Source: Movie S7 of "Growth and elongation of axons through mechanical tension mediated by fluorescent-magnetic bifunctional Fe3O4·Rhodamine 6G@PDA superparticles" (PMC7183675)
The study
The authors make fluorescent, superparamagnetic iron oxide particles coated with polydopamine (FMSPs), load them into neural cells, and test whether pulling on them with a magnet affects neurites and axons. Dorsal root ganglion (DRG) neurons from 1-3-day-old Sprague-Dawley rats are grown in a two-compartment microfluidic chamber: cell bodies are plated in the left compartment, and 150-µm-long microchannels, too low for cell bodies, link it to the right, distal-axon compartment.

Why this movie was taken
It is the magnetic-field-only control (FMSPs−, M+): a magnet is applied but the neurons have no particles. The other groups are particles plus field, particles only, and neither. Single panel, transmitted light (DIC, 20× objective with 2.5× zoom), no fluorescent marker. In the paper's matching figure, white circles mark growth cones; the arrow labelled "magnetic field direction" points right. Recorded at 2.5 min per frame according to the methods; no clock is printed. Scale bar 50 µm.

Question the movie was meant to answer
How do axons and their growth cones behave, in direction and speed, near the microchannels when only the magnetic field is present?

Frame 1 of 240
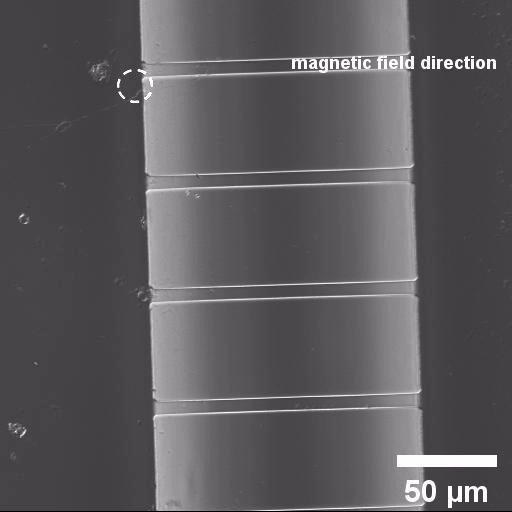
A DRG sensory neuron is extending an axon across the cell-body compartment, and its growth cone, circled, has reached the barrier wall just beside a microchannel mouth. Behind it the axon runs as a faint thin thread to a spindle-shaped swelling, where two even fainter processes meet from the cell-body side. The swelling may be a varicosity at a branch or crossing, or a small Schwann-like cell; without a label I can't tell.

From other work, a growth cone steers by extending actin-rich filopodia and lamellipodia, gripping laminin-like substrates through adhesions and pulling with myosin II, while microtubules advance behind to consolidate new axon. Advance alternates with pauses and retractions, typically at tens of micrometres per hour. Walls and corners guide it too: stiff axons tend to follow edges, so a cone meeting this barrier could turn into the channel, slide along the wall, or withdraw.

The field points toward the distal-axon compartment, but these neurons carry no superparamagnetic particles, so it should have almost nothing to pull on. The control therefore asks what growth cones do from their own motility and the chamber geometry alone, the baseline for judging any particle-mediated pull.

At the start, I see no clear axon inside the channels or emerging on the distal side. A single frame gives no speed or direction yet.

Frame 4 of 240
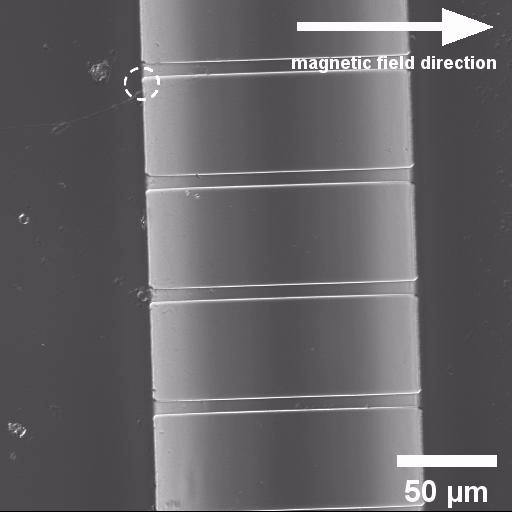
The growth cone is still probing the barrier beside the channel mouth and has not clearly entered. Over roughly 7.5 minutes the circle marking it shifts about 3 µm toward the mouth, but the visible axon tip stays pressed against the wall edge, so I would call this at most a small advance. The cone is probably testing the corner with filopodia too fine to resolve here, while its adhesions hold the axon in place.

Behind it, the axon shaft now reads as a more continuous, gently curved thread, and the spindle-shaped swelling looks flatter and more drawn out along it. Pulling by the growth cone could do this, but so could a slight focus change or the swelling reshaping itself.

The field arrow appears partway through the interval; if that marks the magnet being applied, the axon shows no abrupt jump toward the distal compartment, as expected without particles, though this is too short to settle it.

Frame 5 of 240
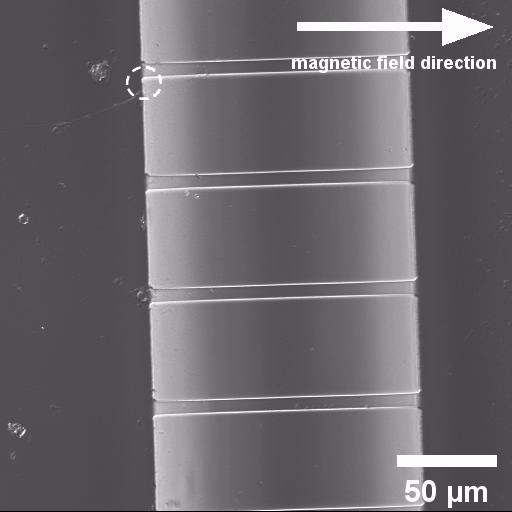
The growth cone is still held up at the corner of the microchannel mouth. Over 2.5 minutes the visible axon tip meets the wall at essentially the same point, and no axon has appeared inside the channel. The authors' circle moves only about 1 µm toward the mouth. Taken as real growth that would be nearly 30 µm per hour, an ordinary pace for a growth cone, but a step this small is within tracking error. The cone may be creeping along the wall edge, where the barrier's bright border would hide it.

The shaft keeps its gentle curve, and the spindle-shaped swelling stays put, so this interval gives no sign that the axon is being towed forward as a whole. Probably adhesions along the shaft and at the tip hold it while actin at the cone continues to turn over. Nothing here suggests a response to the field.

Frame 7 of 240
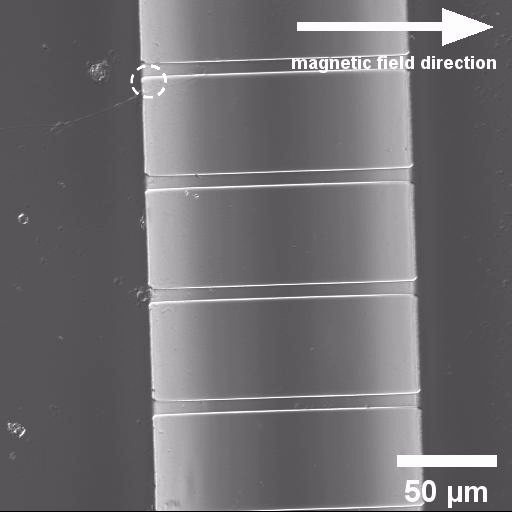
The growth cone seems to be edging past the plane of the wall beside the microchannel corner, as judged by the authors' circle. The circle moves about 2.5 µm distally over 5 minutes and is now centred over the barrier's edge. Its steps are identical from frame to frame, so its positions were probably filled in between hand-marked points; the average, near 30 µm per hour, is an ordinary pace for a growth cone, but the regularity is no evidence of steady growth.

The cone itself remains unresolved beside the bright wall. A faint oblique trace runs under the block from the point where the axon meets the wall, toward the channel's side wall. It may be a fine leading part of this axon or a track left by an earlier one, and it suggests a route beneath the block rather than round the corner.

The last stretch of axon looks slightly straighter, while the spindle-shaped swelling barely shifts. That would fit myosin-driven pulling by the cone against an anchored shaft, though focus also varies here. Advance at this pace needs only ordinary motility, so its agreement with the field direction is no evidence of magnetic pull.

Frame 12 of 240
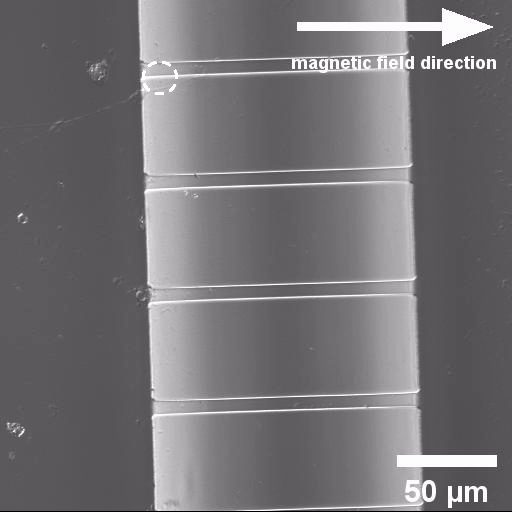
The axon is growing under the barrier block rather than round its corner. A thin dark thread now continues from where the axon meets the wall, obliquely beneath the block toward the microchannel's side wall, along the faint trace seen there before and more distinct than it. The likely passage is a thin gap between block and floor. The authors' circle advances about 6 µm in 12.5 minutes (just under 30 µm per hour), to roughly 9 µm beyond the barrier's edge, and its steps remain perfectly even, so only this average is informative.

The cone itself is not resolved. The swelling and the shaft behind it barely move, so the axon is probably lengthening near its tip rather than being towed as a whole. The likely mechanism is that filopodia adhere beneath the block and actin–myosin traction pulls the tip, while microtubules follow to stabilise the new length.

The axon keeps the oblique heading it had in the cell-body compartment, which also carries it distally. Heading and field point the same way here, so direction alone cannot separate them.

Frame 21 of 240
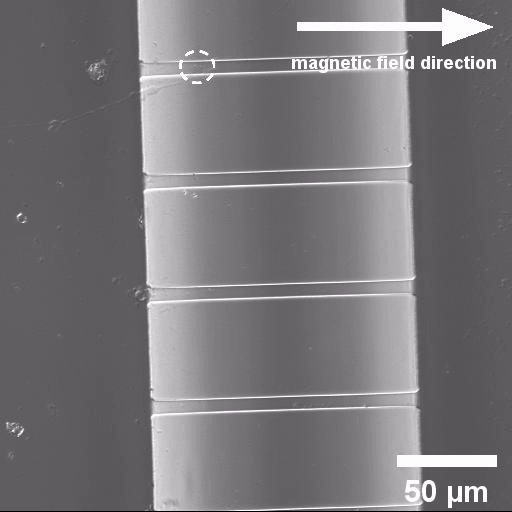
The growth cone is now inside the microchannel, about 28 µm past the barrier's edge, with faint textured material between the channel walls where the circle sits. Behind it, the axon is a clear oblique thread within the footprint of the block, running to the channel's side wall, so it came into the channel from the side through the gap beneath the block. Where it passes under the barrier's edge the thread has broadened, probably as microtubules and membrane fill the new length.

The tracked position advances about 19 µm in 22.5 minutes, near 50 µm per hour. The circle steps at just under 30 µm per hour at first, then abruptly at about 60; because it moves evenly between a few marked points, the average pace roughly doubles but the exact time course is unknown. The swelling creeps only a micrometre or so, toward the cell body, so the axon is lengthening distally rather than being towed. Open substrate in the channel may let actin–myosin traction work more continuously. Without particles, this speed-up shows how much growth cone pace can vary on its own.

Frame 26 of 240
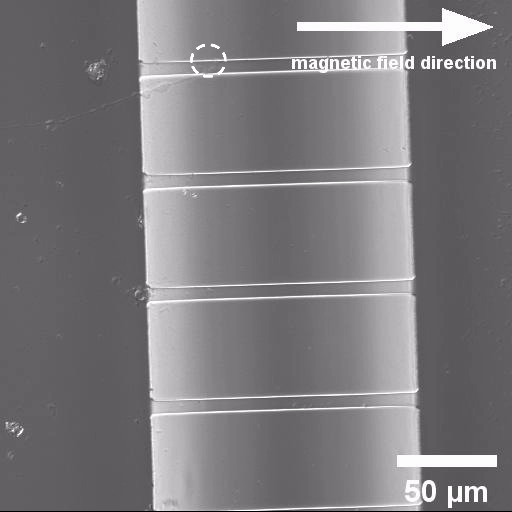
The growth cone has crossed most of the microchannel obliquely and is slowing as it nears the opposite wall. The authors' circle moves about 6 µm farther along the channel, to roughly 34 µm past the barrier's edge, and about 3 µm sideways until its centre lies on the far wall; the visible texture of the cone still lies inside the channel. Most of the pace is lost after the first 2.5 minutes: distal progress falls from near 60 µm per hour to about 20. The brisk run I described earlier was therefore a burst rather than a lasting effect of open substrate.

The sideways drift continues the axon's oblique approach, so the cone probably kept its heading until contact with the wall began to limit traction. It could next turn along the wall or slip under it, as it did to enter the channel.

The swelling behind shifts about 1 µm toward the cell body, against the field arrow, continuing a slow creep since the start. This argues against forward towing, and probably reflects retrograde movement of contents or of an attached cell.

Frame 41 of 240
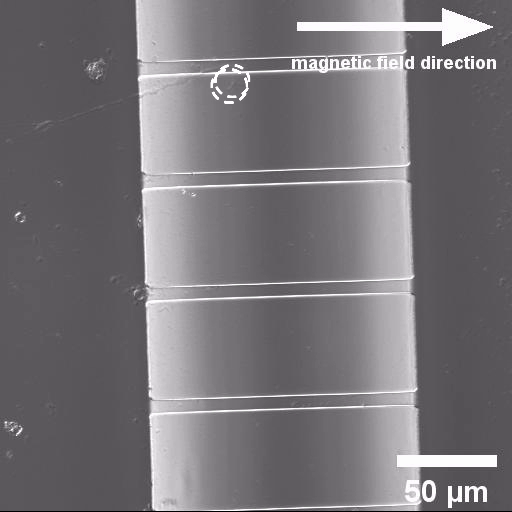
The growth cone is stopped by the far wall of the microchannel, turns back across the channel, and is now under the block it came from. The authors' circle drifts beyond the far wall for about 12 minutes, but the visible streak of the tip never leaves the channel; it lies obliquely against that wall, then bends back. The circle then moves sideways at about 45 µm per hour in the last 12 minutes, and a new streak appears beneath the near block. Net distal gain is only about 11 µm in 37.5 minutes (near 18 µm per hour), reaching about 45 µm past the barrier's edge. In the last frame the authors mark two overlapping circles, so the tip may be starting to split.

The wall probably blocked protrusion on that side, so actin and adhesion shifted to the other flank; a new branch replacing a stalled tip is also possible. The fastest movement is across the field arrow, so steering looks intrinsic or contact-guided.

Behind the barrier, the swelling slips about 3 µm farther toward the cell body. The more angled of the two processes meeting there becomes easier to see while the straight one remains, so this is probably a change in contrast rather than one shaft swinging.

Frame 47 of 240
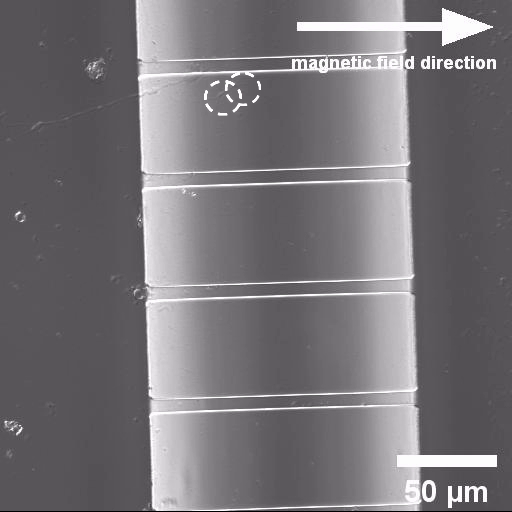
The axon tip has probably split into two growth cones: the authors now follow two positions that diverge steadily to about 11 µm apart, with a faint streak under the block that extends toward the sideways-moving one. The more distal cone is not itself resolved yet.

Each cone moves about 7 µm in 15 minutes, near 28 µm per hour. One gains about 6 µm distally, reaching roughly 52 µm past the barrier's edge, while the other heads mainly sideways and about 3 µm back toward the cell-body side. From other work, tips split when actin protrusion persists on two flanks and microtubules invade both. The opposed distal components under the same field argue against a shared magnetic pull.

The swelling slips about 3 µm farther toward the cell body, and both of the thin processes behind it are still visible. At the edge of the field on the cell-body side, the tip of another, thicker process is just entering view.

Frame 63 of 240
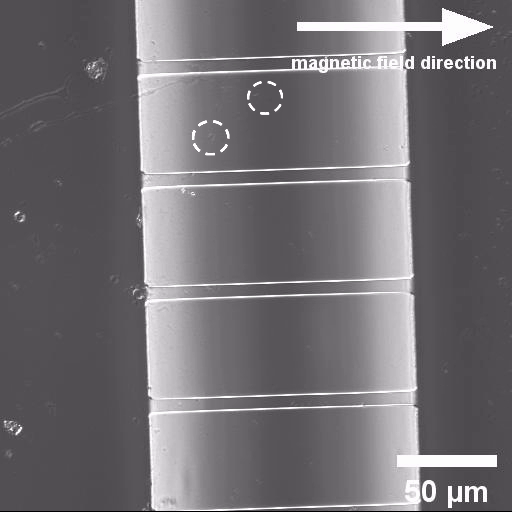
A second axon is growing fast across the cell-body compartment with its own growth cone. Its thick shaft enters view and its tip covers about 25 µm toward the barrier in the first 20 minutes, near 80 µm per hour, then slows. There its tip opens into a fan of fine protrusions, a few micrometres from the first axon's shaft. Halting and spreading so close suggests the cone is probing for new adhesion, probably including the neighbouring axon. The swelling on that axon stays put for now.

Under the block, the two sister cones of the first axon advance independently, which strengthens the bifurcation reading: a faint oblique streak trails the sideways-moving cone, and its visible tip travels with the authors' circle. This cone covers about 21 µm in 40 minutes, near 30 µm per hour, heading across the block toward the next microchannel while ending about 6 µm closer to the cell-body side. Its sister gains about 11 µm distally, reaching 63 µm past the barrier's edge, but slows to roughly half its pace in the second half. Sister branches often compete for microtubules and membrane, so the slowing may reflect competition, or weaker local adhesion.

The newcomer's run is along the field, but it carries no particles and stops within the hour, so this looks like ordinary fast growth.

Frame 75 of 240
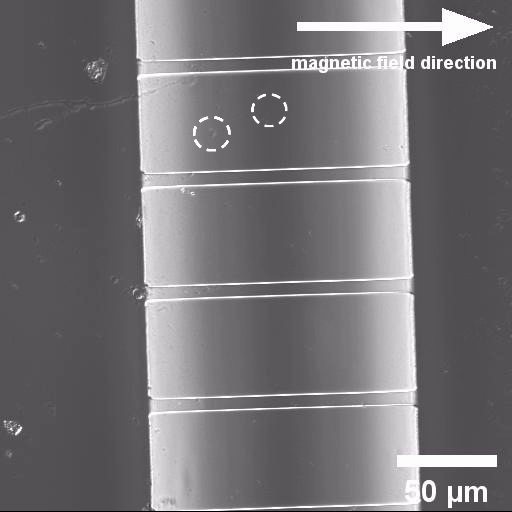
The second axon's growth cone has reached the first axon and is now following it. Its fan of protrusions touches and bridges to the first axon's shaft, then gathers onto it, and the two run side by side to the barrier, with the newcomer's front arriving at the wall in the last frames. The join covers roughly 27 µm in 30 minutes, near 55 µm per hour. This is fasciculation, which in other sensory neurons is mediated by adhesion molecules such as L1 and NCAM; the pioneer's membrane may simply be a better substrate than the floor. The swelling on the first axon is drawn about 3–5 µm toward the barrier as the contact forms, reversing its earlier creep, so the newcomer's traction probably pulls on the shaft it grips.

Under the block, the sister cones swap roles. The sideways-moving one has stalled about 2 µm from where it was 30 minutes ago, yet its tip remains visible as a small textured spot, so it is probably pausing rather than collapsing. Its sister gains only about 2 µm distally and 7 µm sideways, creeping near 8 µm per hour before a burst of roughly 30 µm per hour in the last 5 minutes. The slowing I linked to competition is therefore not a lasting win for one branch. Neither sister favours the field direction.

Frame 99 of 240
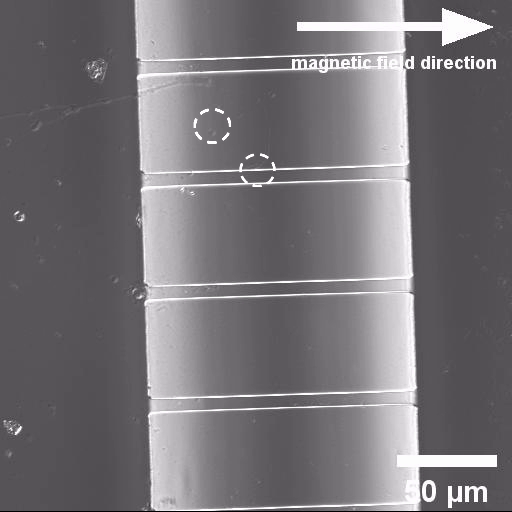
The second axon has followed the first under the block. The thread beneath the block thickens, and a textured, blunt growth cone front travels along it to about 36 µm past the barrier's edge. It covers this distance mostly in the first 40 minutes, near 60 µm per hour, then pauses with its end spread across the pioneer's path. A follower using an existing axon as its track explains this well.

The more distal sister cone of the first axon, now the pioneer, crosses the block until it meets the next microchannel. By the authors' circle it travels about 30 µm in an hour, almost straight across the field at roughly 37 µm per hour for 30 minutes, then at about 26 as it reaches the channel wall, veering about 6 µm toward the cell-body side. A faint thread behind it supports true axon lengthening; adhesion changes or wall contact probably explain the slowing and turn.

The stalled branch's circle backs up about 4 µm, but its textured spot stays put, so retraction there is unresolved.

In the cell-body compartment, the two axons now share one course near the barrier and remain separate nearer the cell bodies. The swelling slides back about 3 µm or more toward the cell body, so the pull it felt when the newcomer made contact has eased.

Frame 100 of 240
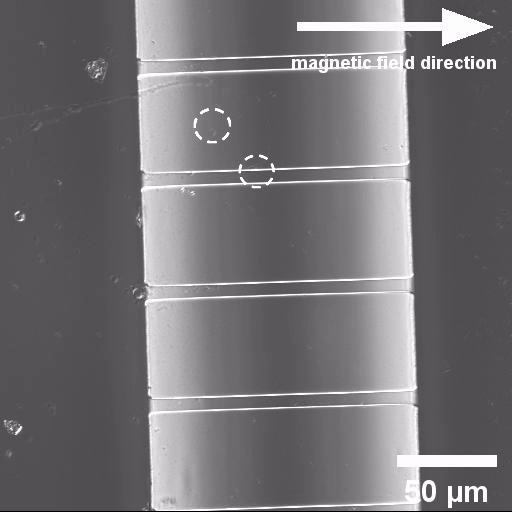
The neuron did not visibly change beyond a possible small step by its more distal growth cone, which is still working across the wall of the next microchannel. By the authors' circle, this cone moves a little under 1 µm in 2.5 minutes, mostly across the field and very slightly back toward the cell-body side. That fits the slowed pace of roughly 15–20 µm per hour it showed on reaching the wall, but a single step this small is within tracking error. The sister branch holds its position and the textured spot remains, so any retraction there has paused.

In the cell-body compartment, the shaft keeps its course but looks fainter. The blocks' shading shifts at the same time, so focus or illumination explains this better than axon thinning. The neighbouring microchannels show no new axon. Nothing in this interval suggests a pull along the field.

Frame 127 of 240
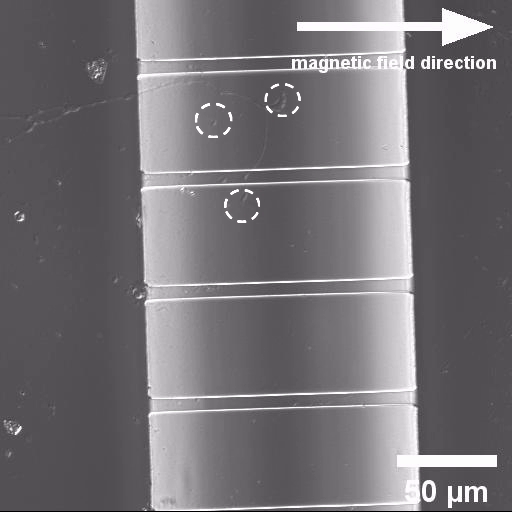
The second axon, following the pioneer beneath the block, has caught up with the pioneer's turn and now leads with its own growth cone. Its broad, textured front resumes after the pause and moves along the pioneer at roughly 30–40 µm per hour, ending about 72 µm past the barrier's edge. Its front can be followed back along the thread through the gap to the cell-body compartment, so a new branch of the pioneer is less likely. The cone goes straight on where the pioneer bends away, so it has probably exchanged axon contact for adhesion to the substrate. Its final heading is mainly along the field, but without particles this looks like inherited direction rather than pull.

The pioneer's cone crosses the next microchannel and passes under the following block, moving about 19 µm in 67 minutes (near 17 µm per hour) and drifting 8 µm toward the cell-body side. A continuous curved thread behind it confirms axon extension.

The stalled branch's spot withdraws about 4 µm, so it is probably a slowly retracting tip rather than a remnant left on the substrate.

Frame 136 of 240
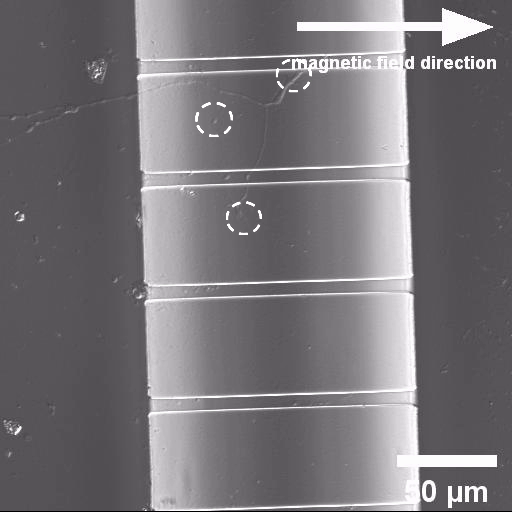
The leading growth cone, that of the second axon, has turned away from the field direction and now heads back toward the first microchannel. It moves about 14 µm in 22.5 minutes, near 37 µm per hour: straight across the field at first, then obliquely distal, reaching the channel wall about 78 µm past the barrier's edge. The mainly distal heading I called inherited was therefore temporary.

Behind the tip, the broad textured cone has drawn out into a thick, straight bar. It begins at the corner where the cone turned and points along its new heading, so it is probably the elongated cone and its newly formed shaft under tension. Where the second axon leaves the pioneer's path, the gentle curve has sharpened into a corner, as expected if both cones pull on a stem held together by adhesion.

The pioneer's cone keeps crossing the next block in the opposite sideways direction, about 6 µm at roughly 17 µm per hour, without further backward drift. The third, stalled tip holds still. Opposite turns under one field point to adhesion and intrinsic steering rather than magnetic pull.

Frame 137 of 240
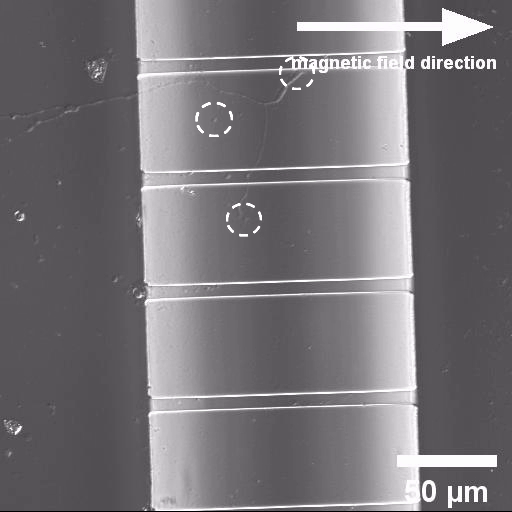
The leading growth cone is still driving extension, working obliquely across the side wall of the first microchannel. By the authors' circle it gains about 2 µm in 2.5 minutes, roughly 1.5 µm distally and 1 µm sideways. That is nominally near 50 µm per hour, but one step is too short to call a speed-up over the earlier 37. The visible shaft still fades at the wall, so the cone itself is not resolved. The shaft's bend near the fork sits slightly closer to the channel, by under 1 µm, which would fit traction from this cone tightening its branch, though the shift is close to the frame-to-frame flicker.

The pioneer's cone creeps on under the next block by about 0.5 µm, consistent with its slow pace, and faint texture at its tip suggests a spread, still-probing cone. The third tip stays stalled. Nothing in this interval points to a pull shared by all three.

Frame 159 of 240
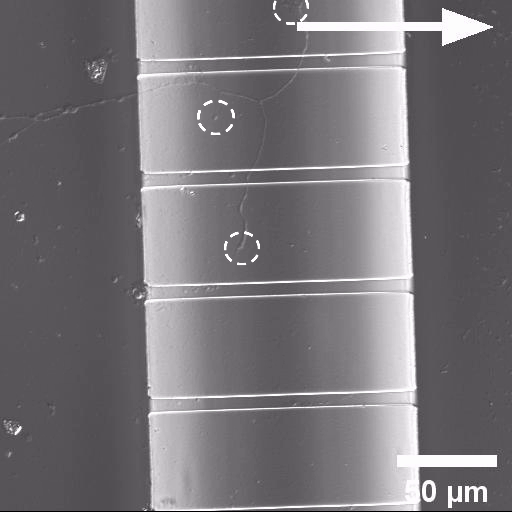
The leading growth cone has crossed the first microchannel and passed under the next block, curving back toward the cell-body side. It advances near 50 µm per hour for about 27 minutes, gaining distally at first, then slows to about 30. It reaches about 87 µm past the barrier's edge before falling back to roughly 78, although the axon keeps lengthening. Adhesion or intrinsic turning probably steers it, against the field arrow.

Its new axon is a thin, smoothly bowed thread; the thick bar moves up with the tip and thins behind it, which supports an elongated cone rather than lasting thickening. The fork is now a clear Y, as expected where two adhering axons part and both cones pull on the shared stem.

The pioneer's cone creeps about 15 µm across the next block, near 16 µm per hour with no distal gain; the third tip remains stalled. In the cell-body compartment, the two axons touch again about 15 µm nearer the cell bodies, with a narrow slit still open between this point and the old junction, so their shafts are beginning to zipper. The swelling, now free of the junction, slides about 10 µm along the first axon toward the cell body, faster than before; a varicosity in retrograde movement or a small migrating cell could do this.

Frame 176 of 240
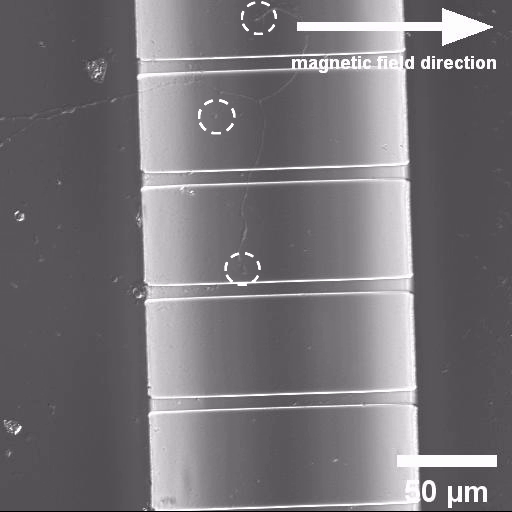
The leading growth cone is completing a U-turn, heading back toward the cell-body side and obliquely toward the first microchannel. It moves about 17 µm in 42.5 minutes (near 24 µm per hour, perhaps a little faster at the end), losing 16 µm of distal ground to end about 61 µm past the barrier's edge. A curved thread trails the tip, so this is growth on a bent path rather than retraction. Sustained adhesion and actin protrusion on one flank could produce such a curve. It runs directly against the field arrow.

The pioneer's cone advances about 10 µm straight across its block, near 14 µm per hour, and is nearing the next channel wall with no distal gain. The third tip stays stalled, and the Y fork holds its place, probably anchored or under balanced tension.

In the cell-body compartment, the swelling slides on along the first axon and out of view toward the cell body, leaving a thin, straight thread where it passed. The rear contact between the two axons moves only about 1 µm, and the slit ahead of it is still open, so zippering is slow here rather than undone.

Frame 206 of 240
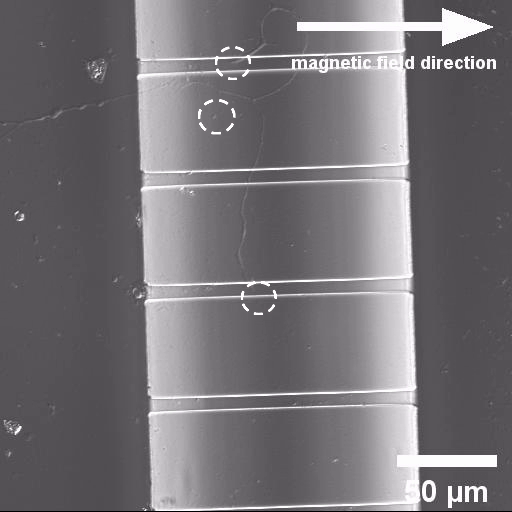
The leading growth cone has finished its loop and entered the first microchannel from the side, still growing toward the cell bodies. It covers about 26 µm net in 75 minutes (near 21 µm per hour) and loses 13 µm of distal ground, ending about 48 µm past the barrier's edge. It first crosses toward the channel, then turns along its wall, so contact probably redirected it. A nearly closed loop of axon stays behind it, confirming growth rather than retraction.

The pioneer's cone creeps obliquely across the next microchannel, about 16 µm at 13 µm per hour, half of it distal. Its axon lengthens behind it, and this distal drift is as slow as its earlier steps, so the field need not explain it. The third tip stays stalled.

In the cell-body compartment, the slit between the two axons closes and their fork moves about 4 µm toward the cell bodies: the shafts have zippered into one thicker, beaded thread. In cultured olfactory axons, shafts zipper when adhesion between them outweighs the tension pulling them apart [PMC5478281], so the same balance has probably tipped here. The beads slide about 5–7 µm toward the cell body, roughly 5 µm per hour, while the tips are not pulled back.

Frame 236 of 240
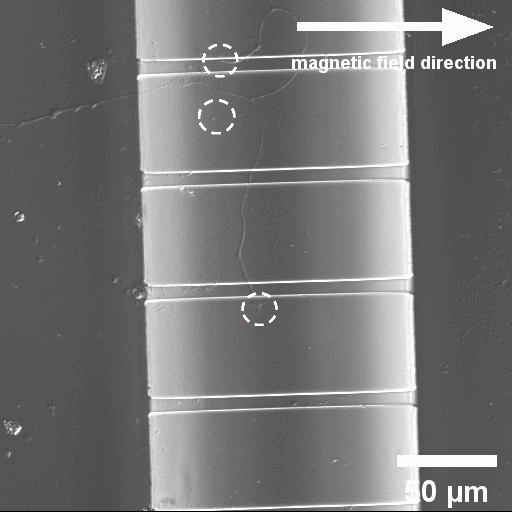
All the growth cones are now stalled, although two were still advancing at the start of this interval. The leading cone runs back along the first microchannel for about 25 minutes, averaging near 20 µm per hour. It then stops about 40 µm past the barrier's edge, shifting back by perhaps 2 µm over the next 50 minutes.

The pioneer's cone crosses the channel wall at its earlier pace, gaining about 5 µm, then holds under the next block. A spread, obliquely textured tip stays visible there and changes shape, so it is probably pausing with active actin turnover rather than collapsing. The shaft behind it now reads as a firmer, straighter line into the channel, which would fit microtubule consolidation or traction, though focus may contribute.

In the cell-body compartment, the two axons stay zippered as one beaded thread, no straighter or wavier than before. Its beads slide another 1–3 µm toward the cell body, more slowly than earlier. With the field still marked and no cone moving distally to any extent, the pauses look intrinsic or adhesion-limited.

